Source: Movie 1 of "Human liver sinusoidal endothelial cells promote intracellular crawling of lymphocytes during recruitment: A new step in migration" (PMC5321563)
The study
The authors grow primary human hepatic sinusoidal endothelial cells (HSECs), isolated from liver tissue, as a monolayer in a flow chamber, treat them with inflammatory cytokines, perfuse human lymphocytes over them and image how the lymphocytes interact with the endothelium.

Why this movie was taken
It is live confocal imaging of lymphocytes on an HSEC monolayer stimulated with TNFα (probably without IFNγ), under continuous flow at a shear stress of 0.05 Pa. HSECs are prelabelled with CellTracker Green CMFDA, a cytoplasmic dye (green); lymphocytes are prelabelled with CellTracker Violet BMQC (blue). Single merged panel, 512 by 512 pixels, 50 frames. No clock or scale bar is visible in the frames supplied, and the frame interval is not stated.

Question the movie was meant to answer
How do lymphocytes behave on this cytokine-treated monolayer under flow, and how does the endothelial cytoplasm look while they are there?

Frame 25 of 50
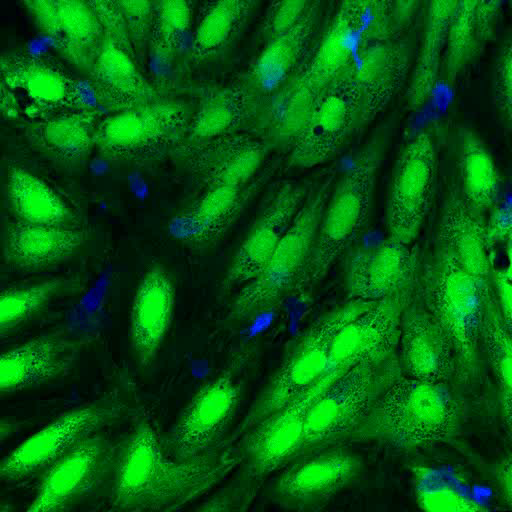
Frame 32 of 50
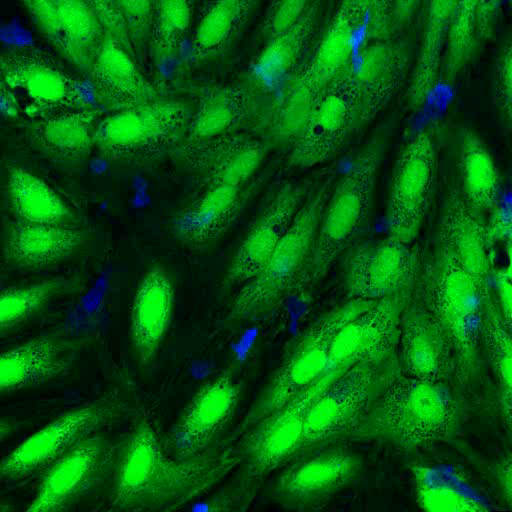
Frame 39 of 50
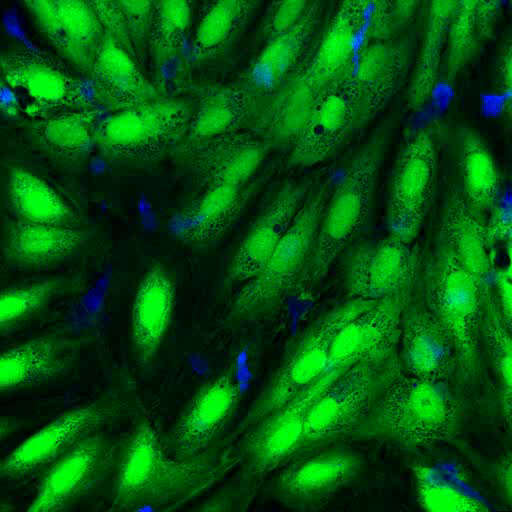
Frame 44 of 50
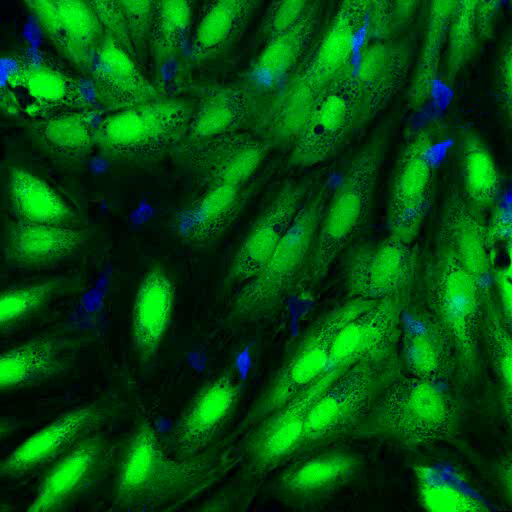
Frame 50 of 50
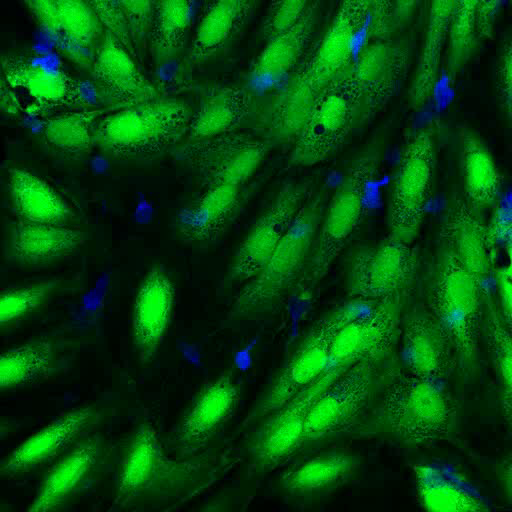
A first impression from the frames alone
Two lymphocytes cross the same HSEC together with very different optical appearance, perhaps in different layers. Seen: in the same frames and focus, the newcomer stays vivid and fairly sharp over the nuclear region, while the lymphocyte going the other way is dim and mottled over the same HSEC and emerges smoother at its flank. Shared focus makes this a partial internal control. Inference: the vivid cell may be on the luminal side and the dim one beneath or enclosed. Uneven dye loading remains a strong alternative because the second cell was dim from the start, and the two cover different parts of the HSEC.

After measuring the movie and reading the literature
Bright and faint immune cells, depth unresolved
A bright and a faint immune cell cross one liver vessel-lining cell together, but the faint one's speckle partly comes from video compression and no measurement here shows that the two lie at different depths.

What cannot be tested comes first: there is no z-stack, luminal label or uncompressed blue channel for this pair, so the layer of either cell is unknown.

What is seen is one event. Two lymphocytes share one elongated endothelial cell. The vivid one crosses the nuclear region towards the lower left at about 13 pixels per frame; the dim one crosses the lower cytoplasm the other way at about 3. The dim cell had about a third of the vivid cell's peak and a sixth of its total signal before contact, so the endothelial cell did not make it dim. It is brighter on leaving.

The mottling is a poor depth cue. The file stores colour at half resolution, and within aligned two-by-two blocks blue and green vary identically. The same cytoplasm without a lymphocyte already carries blue speckle amounting to 38-80% of the variance seen with the dim cell, above half in three of five frames. Smooth simulated cells become two to three times more mottled, relatively, when dim than when vivid. Across this movie, dim objects are more mottled than bright ones on both textured and smooth endothelium (0.17 and 0.15 versus 0.12 and 0.11), so brightness matters more than what lies beneath.

Several measurements limit that reading. Simulations reach only about half the mottle measured; blue matches endothelial texture only modestly; the brightness-and-texture relation is strong in Movie 1 but weak in Movie 3; and the dim cell also scored high once off the endothelial cell, at frame 30. Bright cells on textured cytoplasm did not become equally mottled, so the first reader's refuting outcome did not occur. A real optical contribution is possible.

Other cues do not separate layers. Edge widths match, and both cells lose 20-30% of signal over the endothelial cell. Local green falls 3-5% at the dim cell in some frames, without a transient at fixed sites. The same test finds over 10% loss in 45% of 220 object-frames with TNFα plus IFNγ, against 3% of 162 here, so gross enclosure is unlikely.

Weak loading, small size and a position beneath all remain open. Slow crawling suits the last, as T cells under endothelium are slower (PMC5810271), but one cell each proves nothing.

Green matching identifies the file as Movie 1, TNFα only. Its caption already says lymphocytes crawl below and above the endothelium, and Fig 6A makes such assignments by z-stack in the other treatment. Little is left as new: an unassigned pair.

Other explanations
1. Vivid luminal, dim beneath the HSEC (about 40%). For: caption says cells crawl below and above in this movie; slower crawl, one cell each; brighter and smoother on emergence; codec does not explain all the mottle. Bright cells over textured green did not become equally mottled (0.12; 29 object-frames, 6 sites), so the first reader's refuting outcome did not occur, although low relative mottle is expected of any bright cell. Against: equal edge widths; similar fractional dimming of both. Through an inverted objective (inferred, not stated) a cell beneath would not be behind the HSEC.
2. Dim cell enclosed (about 7-10%). For: local green was 0.95-0.97 of baseline in f39-43 (5 of 8 measurable frames), 0.97 at f47. Against: 1.00-1.01 at f45-46, and fixed-site traces show no transient dip with arrival. Control: green loss above 10% in 45% of 220 object-frames in Movies 3/4 versus 3% of 162 in Movies 1/2. A thin cell within a thick HSEC could escape this.
3. Both luminal, unequal loading or size (about 50%). For: field-wide object peaks 42-193 (5-95%, n=103); dim on and off the HSEC. Against: depth also changes peak brightness.
4. Drift, focus or bleaching: shared by both cells in the same frames, so cannot make the contrast.

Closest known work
PMC5321563 (source; opened): states that cells lie above and below in this sequence; assigns no layer to this pair. PMC5810271 (opened, passages): T cells crawl beneath endothelium, flattened and slower; layer proved by interference reflection, not dye brightness. PMC4155837 (opened, passages): same group's HSEC assay, surface cells phase-bright, migrated cells phase-dark; different optics. PMC8167051 (opened, passages): neutrophils under HUVECs, layer set by TIRF. Left as new: only an unassigned example of two cells on one HSEC. One search for chroma-subsampling artefacts in fluorescence movies gave no match.

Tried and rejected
My first claim that the mottle is mostly endothelial texture was too strong: lymphocyte-free variance is above half in only 3 of 5 frames, and pattern correlations are low. Edge width: uninformative. Block-scale blue/green correlation: -0.47 to 0.13, within about 2 null SD; neither shows nor excludes shielding. Fine blue/green correlation (0.28-0.43 dim, about 0 vivid) is contaminated by the codec. Green loss of 3-5% under the dim cell: no matching transient in fixed-site traces. Mottle regression strong in Movie 1, weak in Movie 3. The disk measure also gave 0.27 for the dim cell off the HSEC at f30, so the drop on emergence is not clean.

